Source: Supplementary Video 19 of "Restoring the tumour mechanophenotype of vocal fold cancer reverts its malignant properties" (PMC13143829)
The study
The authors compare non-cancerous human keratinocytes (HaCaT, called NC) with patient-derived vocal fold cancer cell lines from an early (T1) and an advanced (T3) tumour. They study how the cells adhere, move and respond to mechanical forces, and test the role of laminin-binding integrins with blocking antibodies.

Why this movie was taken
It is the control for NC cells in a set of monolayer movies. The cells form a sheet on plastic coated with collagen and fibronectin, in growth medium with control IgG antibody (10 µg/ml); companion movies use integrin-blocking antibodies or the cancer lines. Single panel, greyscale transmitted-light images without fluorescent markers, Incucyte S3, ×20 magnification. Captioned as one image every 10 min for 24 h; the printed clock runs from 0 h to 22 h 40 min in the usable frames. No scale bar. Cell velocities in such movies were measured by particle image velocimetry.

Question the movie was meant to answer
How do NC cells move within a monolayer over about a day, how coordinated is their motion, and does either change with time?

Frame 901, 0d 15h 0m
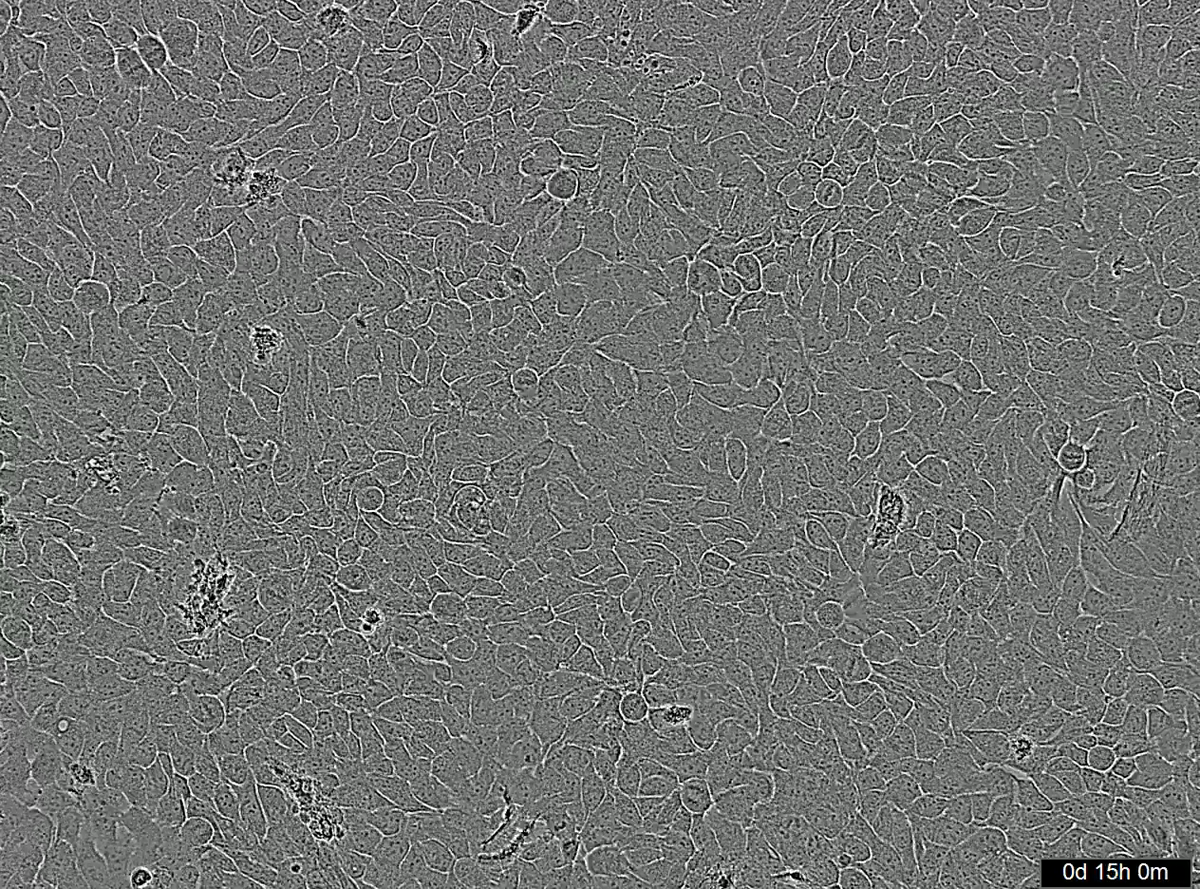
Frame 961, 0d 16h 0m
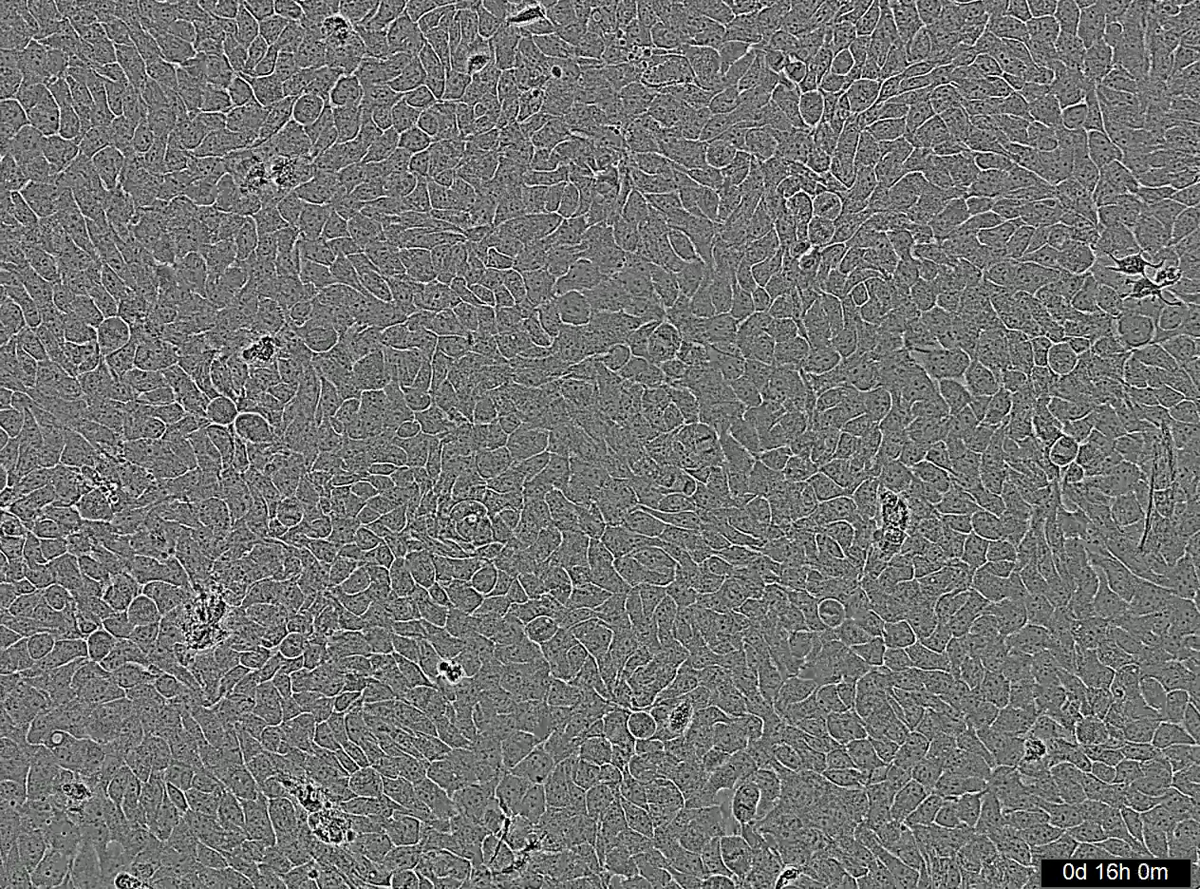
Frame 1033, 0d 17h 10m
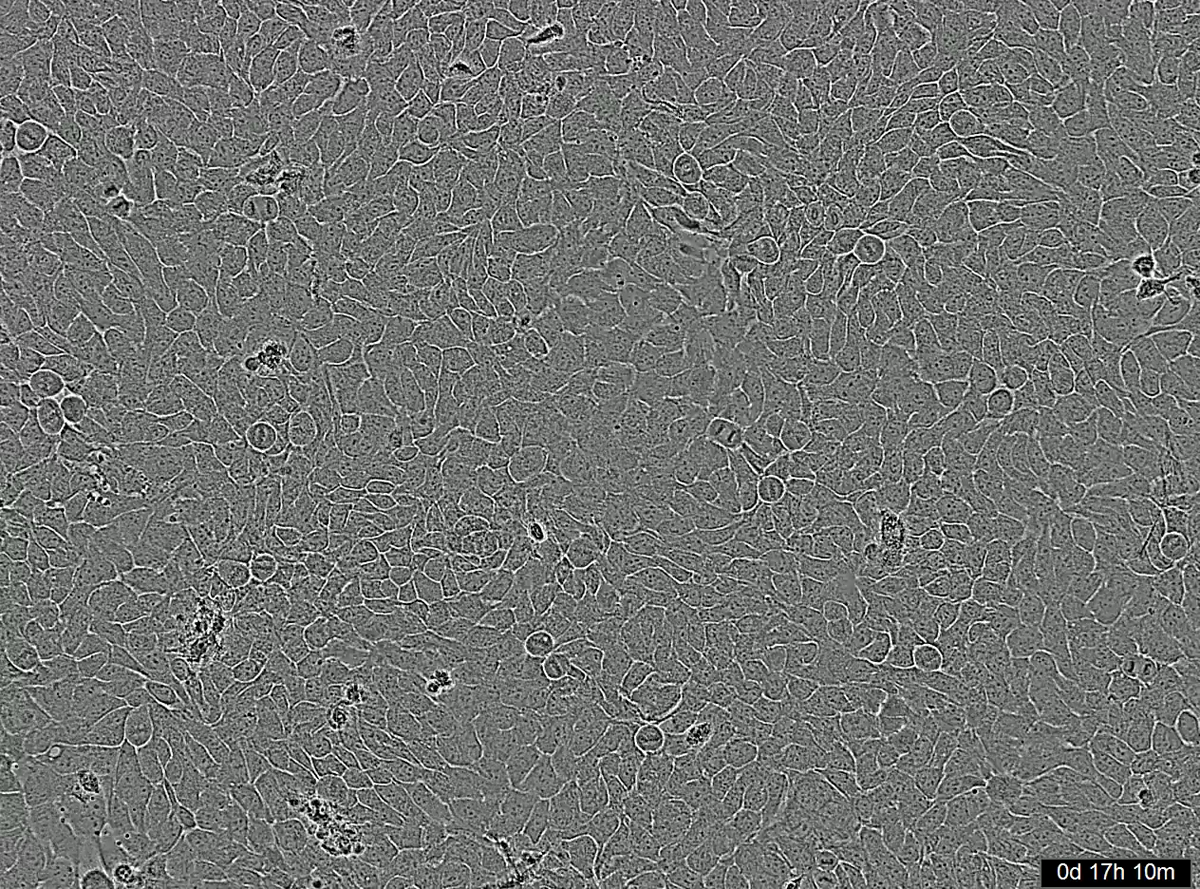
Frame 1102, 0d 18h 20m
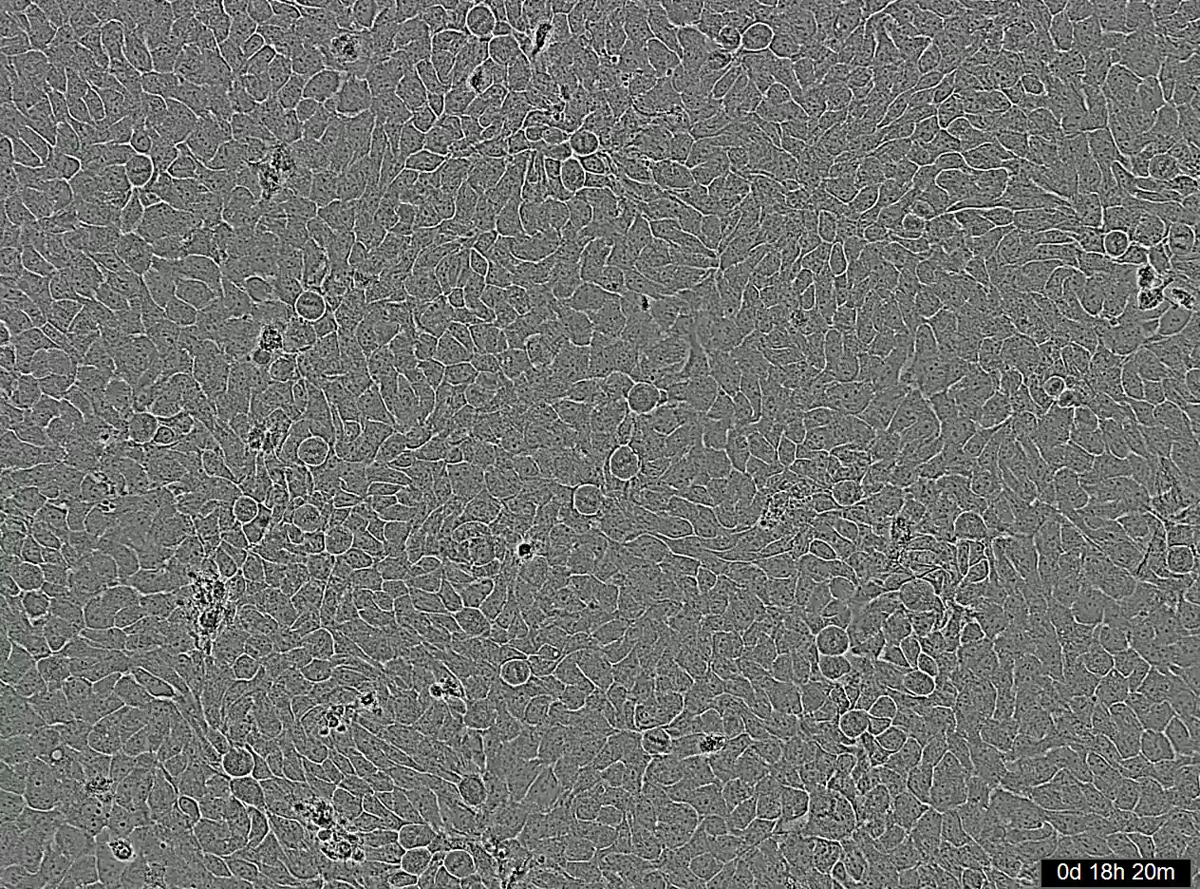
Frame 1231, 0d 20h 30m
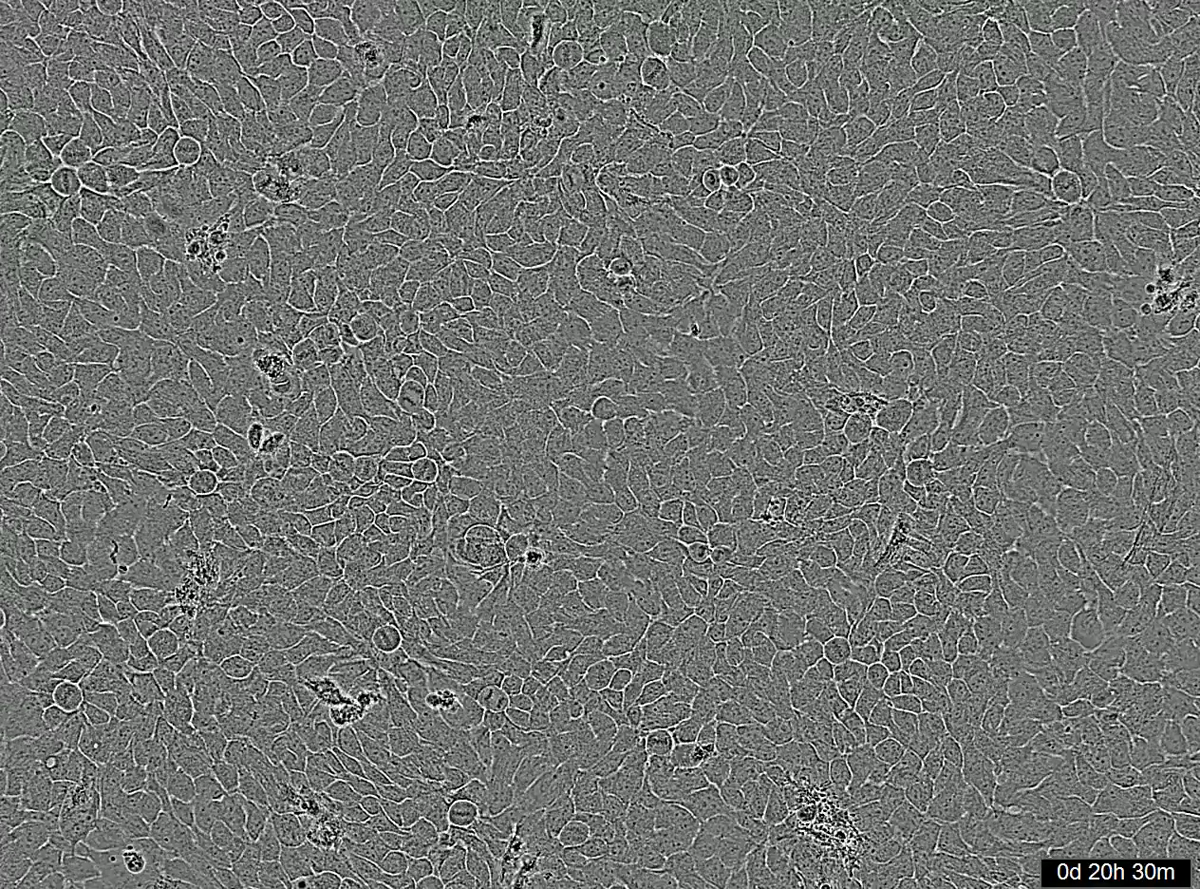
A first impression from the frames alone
One cell holds a metaphase plate for almost seven hours, then dies while still round, as its neighbour divides normally. Seen: the cell is round by 14:50, shows a plate from about 15:20 to 22:10, turns granular at 22:20 and is a cluster of beads by 22:30. A neighbour rounds and divides in about 30-40 min. Most mitoses here take 30-60 min. Established: a prolonged hold with aligned chromosomes usually means the spindle checkpoint stays active, and such cells either die or slip out. Inference: the cause acts on this one cell rather than on the patch, for example a spindle fault, a chromosome error or loss of contact with the matrix. It happens in the control condition, so a background rate of mitotic failure must be known before similar events are blamed on integrin blockade.

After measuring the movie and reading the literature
One cell stalls in division, then dies
In a control sheet of human skin cells, one cell rounded up as if to divide, stayed round for about seven and a half hours while a neighbour divided in under an hour, and then broke up into beads without dividing.

One cell in this control HaCaT sheet entered a long rounded state and died in it; why it did so was not tested, and cannot be from unlabelled images.

Epithelial cells round up to divide and then flatten. I reduced the file to its 137 real images, ten minutes apart, and followed the cell through each. It rounds at 14:40, stays a sphere in nearly the same place, becomes granular at 22:20 and is a cluster of beads by 22:30, with no furrow or daughters. That is about 7 h 40 min. The neighbour below rounds and divides in 30-40 min.

The first reader's title overstates the plate. A faint bar shows at about 15:10-15:30, none is readable at 15:40-16:20, a sharp one rotates from 16:40 to about 20:30, and it is irregular until death. So a plate is clear for about four hours. My elongation measure does not separate the late phase cleanly from the sharp phase, so that last distinction is by eye. Scattered chromosomes, tilt and focus are all possible.

Is it rare here? One of 103 rounded tracks lasted 20 images or more, and the slowest divisions seen took about 2 h 20 min. The tracks include debris, the detector was tuned until it kept this cell, and fast early motion (Fig. 3d) can split tracks, so this is not a rate.

In companion NC movies, long-rounded cells that bead number two in anti-beta1 (about 6.8 and 5.4 h), one in anti-alpha6 (about 3 h), none in anti-alpha3 and none clear in anti-alpha3alpha6, which has one with an unclear exit. T1 could not be scored. None of these cells showed a convincing held plate. Two against one in single fields is no evidence for an effect of blockade. The reader's caution about a background rate is fair, but the rate remains unmeasured.

The paper uses the movie for speed, correlation length and alignment (Fig. 3d,e; Extended Data Fig. 4d), and keyword searches found no mitotic scoring. Death during prolonged mitosis is established with drugs (PMC10764939), and death in mitosis has been scored in HaCaT under cisplatin (PMC5029634). What remains is one well-followed, unforced example of a known fate. Histone and caspase labels, and counts of all mitoses over replicate fields, would test the cause and the rate.

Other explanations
1) Two cells in succession, exchanged unseen in the plate-less gap (about 2%): against, the ring is found within 1 px of the tracked centre in each of k94-98.
2) A dying or detaching round cell whose bar is not chromosomes (about 13%): for, long-rounded cells in anti-beta1 show mottled or slit interiors that I cannot call metaphase, and the plate here is unclear for part of the time. Against, about 4 h of a sharp central bar like those in dividing cells.
3) Trigger from the adjoining granular dead body or poor matrix contact (about 10% as trigger; compatible with arrest): for, that body stays within 1-2 cell widths throughout. Against, the cell just below divided on time. Other cells beside debris were not scored.
4) Imaging artefact (about 2%): frame repeats and clock checked; neighbours keep normal contrast.
5) Imaging light or culture stress: untested; no unilluminated control.
Percentages are judgement, not computed.

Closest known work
Nearest opened: PMC5029634 (read in part), live fate scoring in HaCaT and UM-SCC-38 with cisplatin. Same: HaCaT, single-cell fate with death in mitosis as a class; its abstract links prolonged mitosis to death in mitosis. Differs: drug treated, and that link is for the resistant cancer line.
PMC10764939 (read in part): cells arrested in mitosis die or slip, timing set by BCL2-family proteins. Same: fate. Differs: imposed arrest, HeLa and RPE1.
Not opened (abstracts only): PMC3006339 (slippage versus death); PMC3149067 (scattered chromosomes after long metaphase); PMC7370216 (CDC20 loss and metaphase arrest in keratinocytes); PMC10620154 (light prolongs mitosis in fluorescence imaging).
Left as new: only one unforced example in an IgG-control HaCaT sheet. I did not find a published spontaneous rate for HaCaT, but the search was short.

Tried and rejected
Ring threshold 0.3 missed the known cell in many images; lowered to 0.22. Granularity cut 37 lost it; cut 56 kept it: both settings were chosen knowing the target, so 1 of 103 is descriptive, not a blind test. Longest uncut tracks were dead bodies or the printed clock. T1 IgG tracking failed. A check failed for memory; a check was empty. Two further anti-beta1 tracks were not scored: one still round at the movie end (about 2.8 h) and one that merges with nearby debris.

